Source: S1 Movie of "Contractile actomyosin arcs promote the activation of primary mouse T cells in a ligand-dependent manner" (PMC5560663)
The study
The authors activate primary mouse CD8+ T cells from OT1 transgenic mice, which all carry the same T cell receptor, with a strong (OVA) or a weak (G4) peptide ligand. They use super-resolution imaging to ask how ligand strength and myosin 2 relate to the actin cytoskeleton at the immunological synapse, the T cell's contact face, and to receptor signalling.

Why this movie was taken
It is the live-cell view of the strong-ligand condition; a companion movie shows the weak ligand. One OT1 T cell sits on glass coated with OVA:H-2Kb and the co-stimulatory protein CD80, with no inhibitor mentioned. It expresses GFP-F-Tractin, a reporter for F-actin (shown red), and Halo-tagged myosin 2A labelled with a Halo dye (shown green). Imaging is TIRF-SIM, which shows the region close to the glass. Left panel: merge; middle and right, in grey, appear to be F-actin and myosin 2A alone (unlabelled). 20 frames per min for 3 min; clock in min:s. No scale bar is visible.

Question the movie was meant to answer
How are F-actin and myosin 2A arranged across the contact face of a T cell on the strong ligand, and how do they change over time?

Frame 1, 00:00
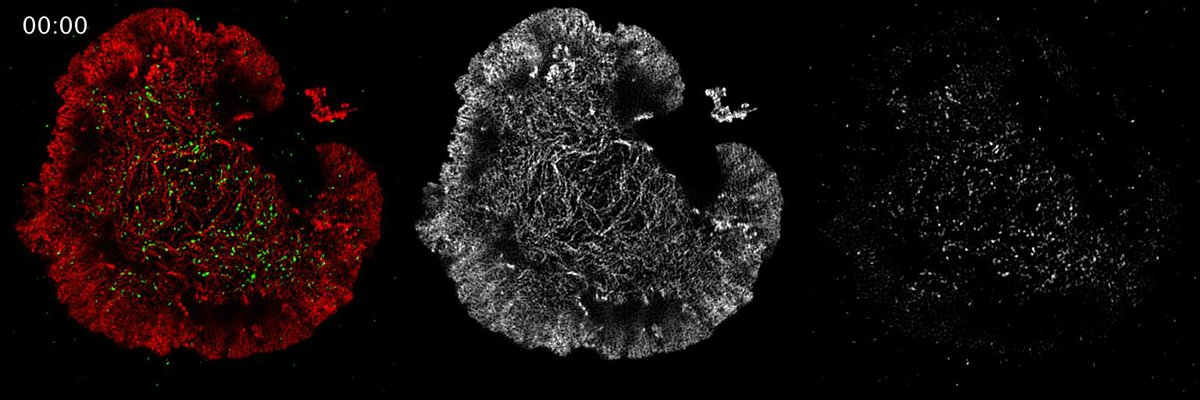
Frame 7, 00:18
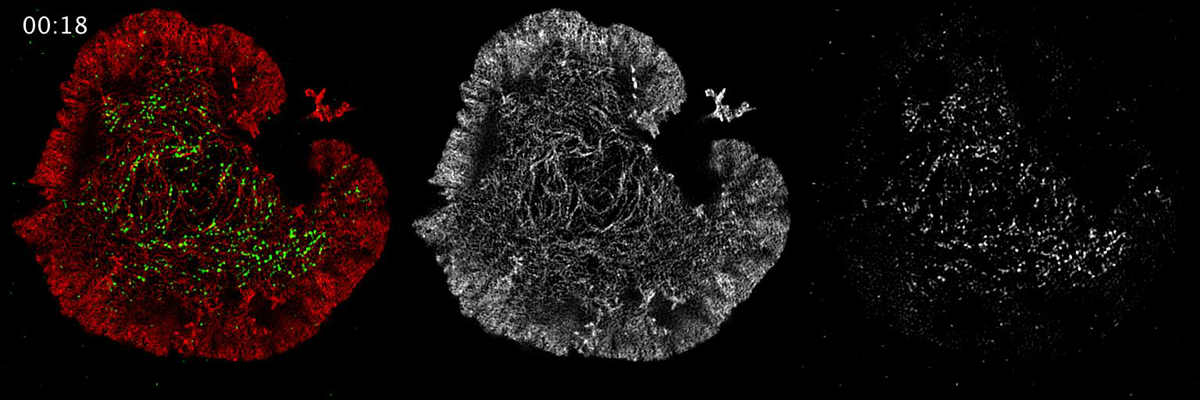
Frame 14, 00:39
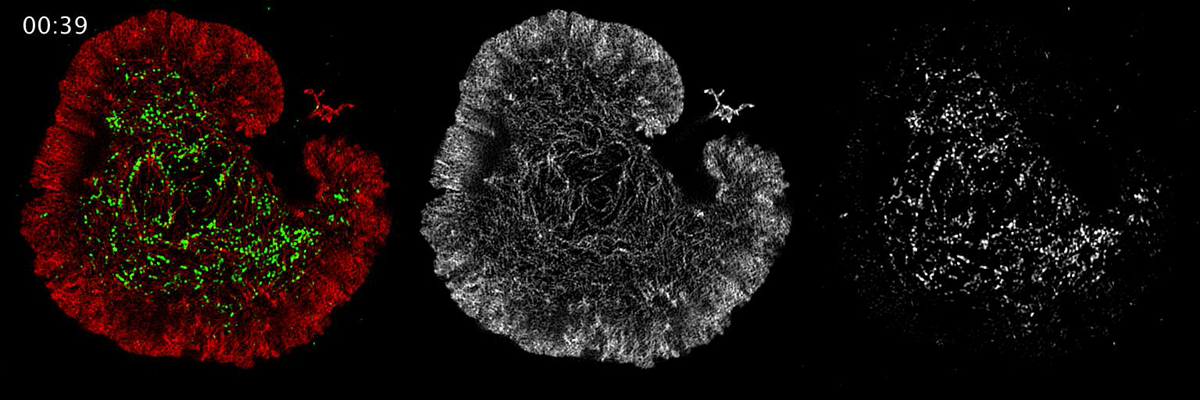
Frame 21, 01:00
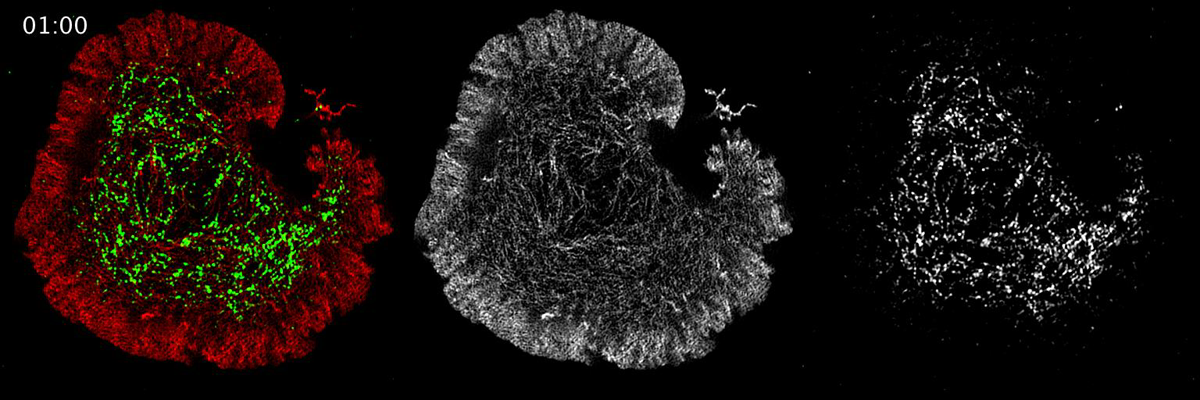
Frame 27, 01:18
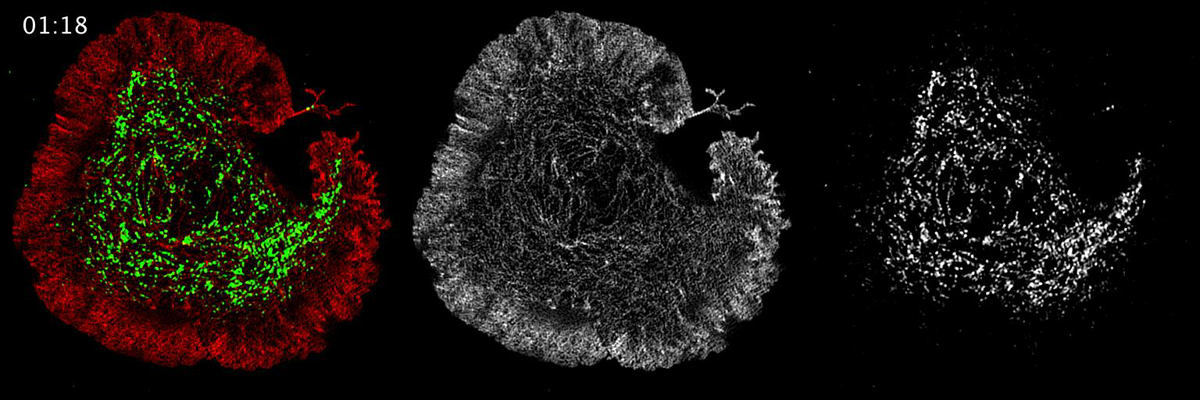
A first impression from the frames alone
Myosin 2A builds up while the inner F-actin thins and its inward flow slows. Seen: myosin 2A puncta rise from sparse and dim at 00:00 to a dense field by about 01:36, then plateau. Over the same period the long, bright inner F-actin bundles give way to finer, dimmer filaments. The notes record inner flow falling to about a third of its early speed, while the rim stays bright and keeps flowing. Known: myosin 2 is usually credited with driving or organising inner arc flow, so more myosin with slower flow is not the simplest expectation. Inference: myosin may act increasingly as a cross-linker or brake, filaments may be severed or compacted under tension, or grip on immobile ligand may increase. Lifting of the membrane alone fits poorly, because myosin brightens in the same zone.

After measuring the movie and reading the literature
T cell's inner actin network stalls, myosin builds
In one filmed T cell on strongly activating glass, the inner actin network gained about four times more motor protein over three minutes, lost about a third of its actin signal, and nearly stopped moving inward while the outer rim kept flowing, but the motor was not shown to cause the stop.

What cannot be claimed comes first. This is one cell, and the tests that would tie the slowing to myosin locally came out against it. Across 46 windows, when myosin rises does not predict when flow halves, and lagged changes are near zero. At matched radius and time, local myosin barely predicts speed. No inhibitor, light-dose, membrane or ligand-mobility control exists for this movie.

The observation itself holds. A T cell on strong ligand has an actin rim that assembles and flows inward, and an inner zone where myosin 2A gathers filaments into arcs. Over three minutes inner myosin rises about fourfold, in 6 of 6 sectors. Inner actin falls from 0.78 to 0.43 of rim brightness, so bleaching or display scaling is not enough. Much of the apparent filament thinning is dimming. Myosin puncta at fixed radii slow to 10-28% of early speed, in 39 of 39 grid cells. Kymographs show the same puncta sliding inward and then running flat. Motion injected into late frames was recovered. The rim keeps 79% of its speed. A fast actin minority persists in filtered data, so actin arrest is less certain than myosin arrest.

Order is only a tendency. Myosin gain precedes slowing in 31 of 46 windows and follows in 14. Inner sectors slow before outer ones in 4 of 7 to 6 of 6, depending on the assumed centre.

The explanation I keep, at about 40%, is a cell-wide maturation: persistent myosin and grip on fixed ligand hold the inner network. Holding is inferred. The imaging itself is close behind, at about 30%. Dye on the motor could lock it to actin, the slowing starts with the recording, and example fixed strong-ligand cells at seven minutes keep bright inner arcs. Continued rim flow argues against general damage, not against damage to labelled myosin. The weak-ligand movie lacks the change but is a poor control.

The source paper uses the movie to show arcs and reports no flow or time course in what I read. The nearest paper shows immobile integrin ligands slowing T cell actin between surfaces; another shows flow falling to near zero centrally in space. What remains new is slowing in time at fixed inner radii beside a flowing rim. Key arc papers could not be opened. The deciding test: start imaging at different times after contact and vary light dose. A clock set by contact means maturation; one set by illumination means artefact.

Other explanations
1. Light or probe effect (about 30%): dye on the motor plus repeated two-colour TIRF-SIM could lock labelled myosin onto actin. For: slowing is monotonic from the first frames and cell-wide rather than locally tied to myosin; late dim inner actin differs from bright inner arcs in fixed strong-ligand cells at 7 min (Figs 1A, 3A), though those are single example images with another label. Against: rim keeps flowing; S2 shows no such change at 15 frames/min, but its light dose is unknown. Untested.

2. Ligand or integrin drag alone, myosin a bystander (about 15%): immobile ligands slow T cell actin (PMC5778112). For: no local myosin-speed link. Against: no adhesion reporter, and only pMHC and CD80 are on this glass.

3. Myosin piles up because flow stops (about 10%): speed halves first in 14 of 46 windows and tracks converge. Against as sole cause: myosin leads in 31 of 46 and total signal triples.

4. Membrane height, bleaching, rescaling, drift (under 5% for the whole pattern): opposite changes of two labels in one zone, the inner/rim ratio and the moving rim argue against. Reporter redistribution could still give part of the actin dimming; untested.

5. Fixed SIM pattern mimicking stasis: a real concern for late actin and S2. Rejected for S1 myosin because the same puncta are seen moving and then decelerating.

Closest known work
Nearest: PMC5778112 (opened, Results passages): integrin ligands, especially immobile ones, slow T cell actin flow. Same: slowing on fixed ligand. Differs: compares surfaces, at the lamellipodium. Left as new: in one cell, fixed inner radii slow over two to three minutes while myosin 2A rises and the rim flows on.

PMC4956410 (opened by keyword): Jurkat flow falls from about 100 nm/s at the edge to near 0 at the actin-depleted zone. A gradient in space, not in time; their repeat photoactivation found no change in velocity with time.

PMC8966475 (opened by keyword): mouse CTLs, slower actin with higher traction and faster myosin; conditions compared.

PMC12993941 (opened by keyword): immobile ICAM1 disrupts centripetal flow.

PMC9142150 (opened by keyword): B cell arcs, slow pSMAC and fast dSMAC flow; no arrest found.

PMC3421155 (opened by keyword): losing or inhibiting myosin IIA impairs synapse maturation or slows clusters.

PMC4448150 (abstract only): cortical actin falls across CTL synapses within 1 min, so actin loss alone is ordinary.

PMC5100289, PMC3373411, PMC3302739: requested, not available; the first two are key arc and flow studies, so novelty is not secured.

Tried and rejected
Local myosin brake: half-time match (rho 0.06), lagged increments (at most -0.13) and matched-radius density (rho -0.16 to +0.14) all failed to support it. Strict 'myosin always first': rejected, 14 of 46 windows go the other way. Clean outward wave: narrowed, 4/7 to 6/6 sectors by centre, myosin half-gain also moves outward (rho 0.38), and 'radial speed' there keeps the original centre's direction. Finer filaments: mostly dimming. Whole-pixel PIV biased to zero for slow flow, replaced. Running-mean detrending filters out slow movers, so it cannot measure arrest, but its fast minority is reported. No physical units: no scale bar.

